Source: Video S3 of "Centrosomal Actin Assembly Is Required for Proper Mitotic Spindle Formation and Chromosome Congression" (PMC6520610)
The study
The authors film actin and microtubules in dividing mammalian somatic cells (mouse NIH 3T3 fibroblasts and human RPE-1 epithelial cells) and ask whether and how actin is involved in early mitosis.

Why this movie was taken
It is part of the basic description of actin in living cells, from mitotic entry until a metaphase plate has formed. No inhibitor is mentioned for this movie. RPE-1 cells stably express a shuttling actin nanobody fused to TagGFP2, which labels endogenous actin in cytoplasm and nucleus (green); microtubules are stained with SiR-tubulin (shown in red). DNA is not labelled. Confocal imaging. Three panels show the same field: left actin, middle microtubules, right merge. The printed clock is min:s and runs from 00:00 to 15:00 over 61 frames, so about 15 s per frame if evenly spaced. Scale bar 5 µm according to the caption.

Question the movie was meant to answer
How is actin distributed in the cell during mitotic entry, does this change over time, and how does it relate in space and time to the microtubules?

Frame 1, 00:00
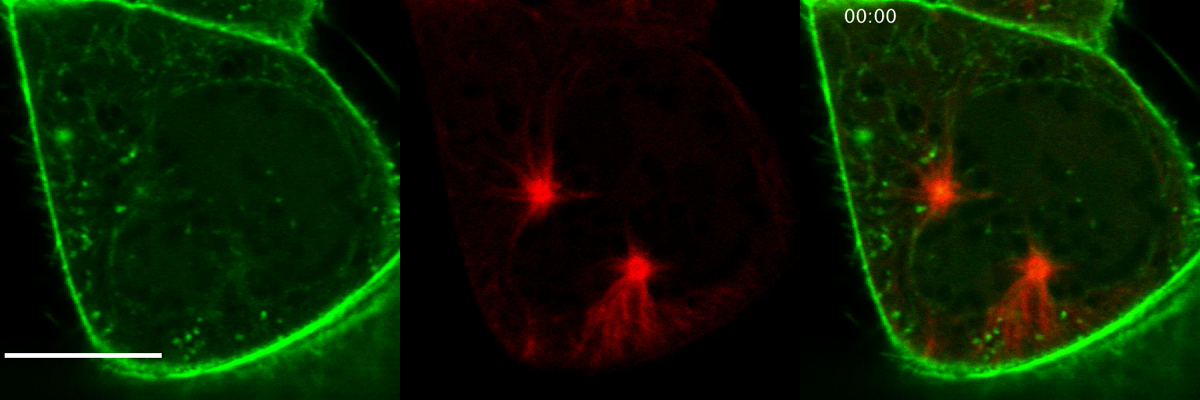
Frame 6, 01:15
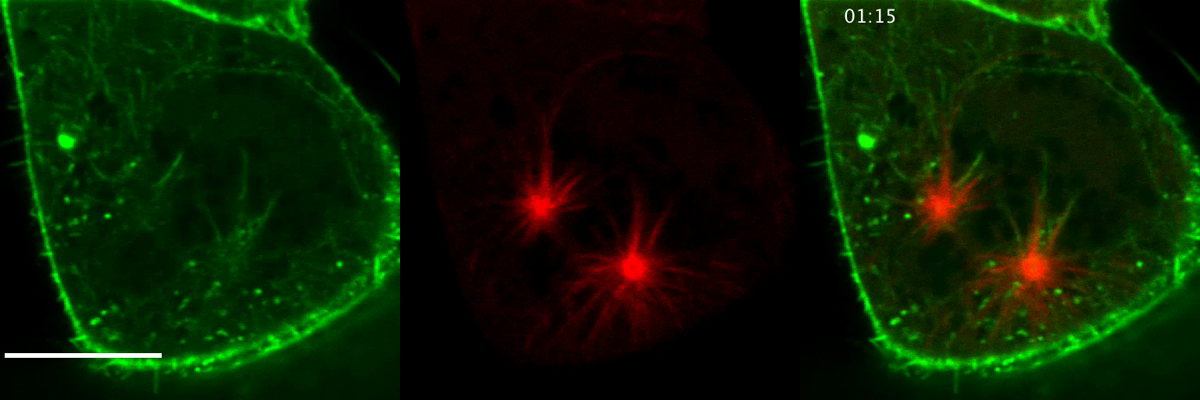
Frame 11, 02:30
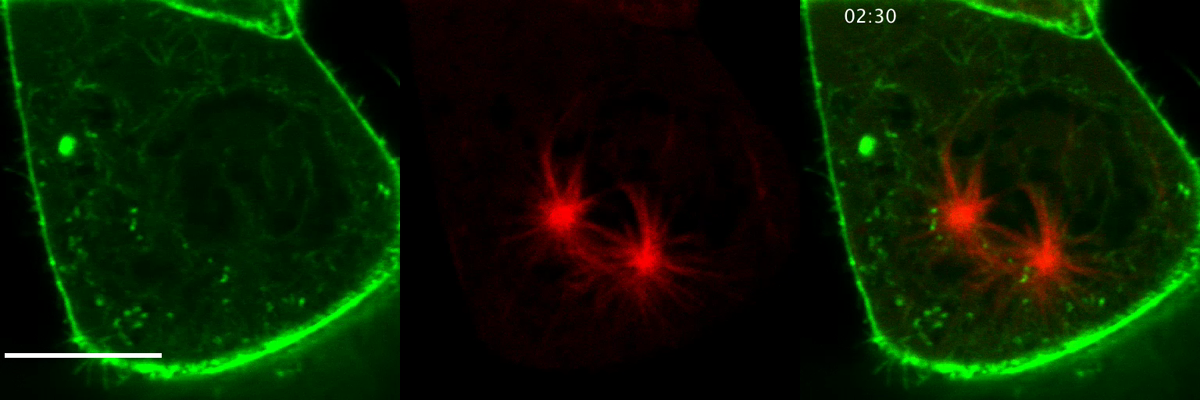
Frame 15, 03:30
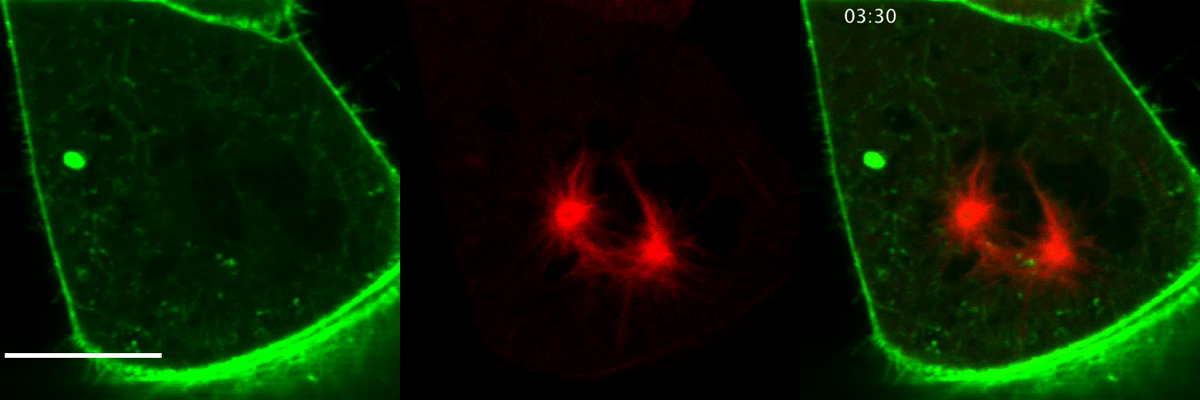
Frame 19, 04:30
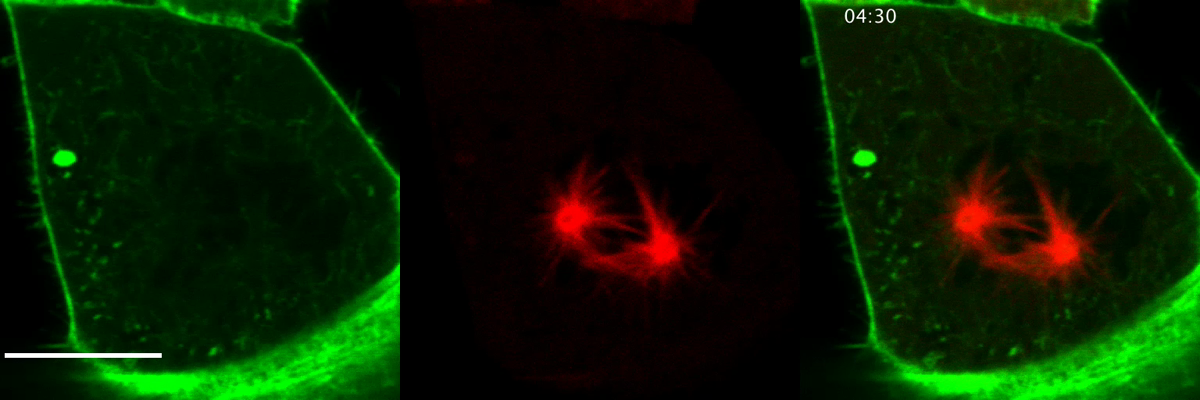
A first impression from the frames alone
Long actin spikes form only on rays facing the opened nucleus, not on the dense cortex-facing fan. Seen: between 00:15 and 02:00 the long spikes point into the nuclear space, while the lower aster's large fan toward the cortex carries puncta but no comparable spikes. Microtubule density alone therefore does not predict where spikes appear. Inference: something local to the nuclear space may permit them, for example released nuclear actin regulators, a chromatin-derived Ran-GTP signal, envelope remnants, or simply a low-background space where spikes are easier to see. This sidedness could separate a general centrosomal actin nucleator from a nuclear trigger.

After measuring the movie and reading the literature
One aster's actin spikes favour the nucleus
In the one cell filmed, one of two microtubule stars grew long actin spikes toward the opening nucleus and almost none along its denser fan toward the cell edge, while the other star showed no clear one-sidedness.

When this RPE-1 cell enters mitosis, its two centrosomes indent the nucleus and actin spikes extend from them for about two minutes. The first reader said that in both asters long spikes form only on rays facing the nucleus. That holds for one of two asters, in one cell, and even there chance is not excluded: rotating the profiles matches the bias in 26 of 180 positions. The tests that would show cause, such as 3D counts in many cells, an envelope reporter or a Ran block, cannot be run on these files.

At the lower aster, in frames 2-9, 19.5% of nucleus-facing rays carry a continuous, background-subtracted actin line against 1.1% of cortex-facing rays, although the cortical fan holds more tubulin (66 against 39). Frame 3 is nearly a tie and frame 9 reverses. Injected spikes of amplitude 20 are recovered in 97% and 92% of placements, so strong spikes are not simply hidden; faint ones would be missed on either side.

At the upper aster the brightest spike faces the nucleus, but passing rays are equally common on both sides (7.2% against 7.3%). Only the strictest cut gives a mild nuclear excess (about 5.6% against 3.3%). Cytoplasmic hits recur near 184-192 degrees, some perhaps aligned puncta, and roughly radial filaments lie farther out.

That tubulin density alone does not predict spikes is fair: correlation is about 0.1, and spikes are mostly gone by frames 10-12 while nuclear-sector tubulin stays high, though that sector includes the bundle between the asters. A nuclear trigger is untested. The simplest account is spindle actin made at the centrosome and extending with microtubules that enter the nuclear space: lower-aster nuclear-sector tubulin rises from 16 to 55 while the fan falls from 68 to 56, and in S6 a small actin aster appears within the nuclear outline with the first clear tubulin aster. That these microtubules choose the rays is inference. Ran-GTP has a starfish precedent, on chromosomes, but no marker here tests it.

The paper already states that these structures protrude into the disassembling nucleus and arrows them in Figures 1C and 2A, the latter apparently this cell. Its quantification is a round region at the centrosome, so the angular comparison is all that is left as new. Four of five other movies show inward spikes by eye; none gives a fair sidedness test. A recent study saw no spindle actin with its own method.

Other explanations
1. Easier visibility in a dim nuclear space, about 20% as main cause. FOR: dense cytoplasmic meshwork in S1; poorer cytoplasmic recovery at the upper aster. AGAINST: near-equal recovery of realistic injected spikes at the lower aster. Faint spikes (amplitude 10) are missed on both sides, so this is not excluded for them.
2. Nuclear permissive signal (Ran-GTP, released actin regulators, envelope remnants), about 15%. FOR: inward spikes early in mitosis; Ran-GTP/Arp2/3 actin in starfish oocytes (PMC6080919). AGAINST: that actin sits on chromosomes, not centrosomal rays; the upper aster has cytoplasmic hits as often at >8. UNTESTED: no DNA, Ran or envelope marker, and tracer levels could not date envelope opening.
3. Focal plane and geometry, about 7%. FOR: single section. AGAINST: the cortical microtubule fan is sharp in the same plane. Cannot be settled without z data.
4. Chance asymmetry of one aster. FOR: 1 of 2 asters, 26 of 180 rotations. Open alongside every mechanism and not counted in these shares.
Unlisted causes, about 8%.

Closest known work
Nearest: PMC6520610 (source; opened). Same cells and spikes, growth into the nuclear compartment reported and arrowed. Left as new: only the angular comparison with the cortical fan, seen in 1 of 2 asters.
PMC11260166 (FAM110A, PNAS 2024; opened, passages): FAM110A links spindle actin and kinetochore microtubules in RPE cells; no sidedness in passages read.
PMC6545563 (EMBO J 2019; opened, passages): centrosomal actin in mitosis, with a burst at mitotic exit between astral microtubules and little in STLC-arrested prometaphase; a different stage.
PMC6080919 (starfish oocyte; opened, passages): Ran-GTP-dependent Arp2/3 actin at envelope breakdown, on chromosomes.
PMC7262599 and PMC6634967 (opened, passages): perinuclear actin network, not spikes.
PMC13258745 (eLife 2026; opened, passages): saw no actin network inside the nucleus or on the spindle with its method and cell line; this counts against generality.
PMC7028370 (abstract only): actin spikes from the lamina in starfish oocytes.

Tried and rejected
Masking by bright cytoplasm: tested by injected spikes, rejected as main cause for strong lower-aster spikes, not for the upper aster or faint spikes. Tubulin density as predictor: weak (rho 0.13 and 0.10). Significance by rotation: not reached, 26 of 180 lower, 87 of 180 upper. Dating envelope opening from tracer levels: failed, tubulin haze is about equal inside and outside from frame 1 and actin nearly so. S2, S5, S6 as independent sidedness tests: by eye only, geometry unsuitable. Not done: S5 actin-versus-tubulin timing, removal of the inter-aster bundle, CK-666 and SMIFH2 movies (movie limit).

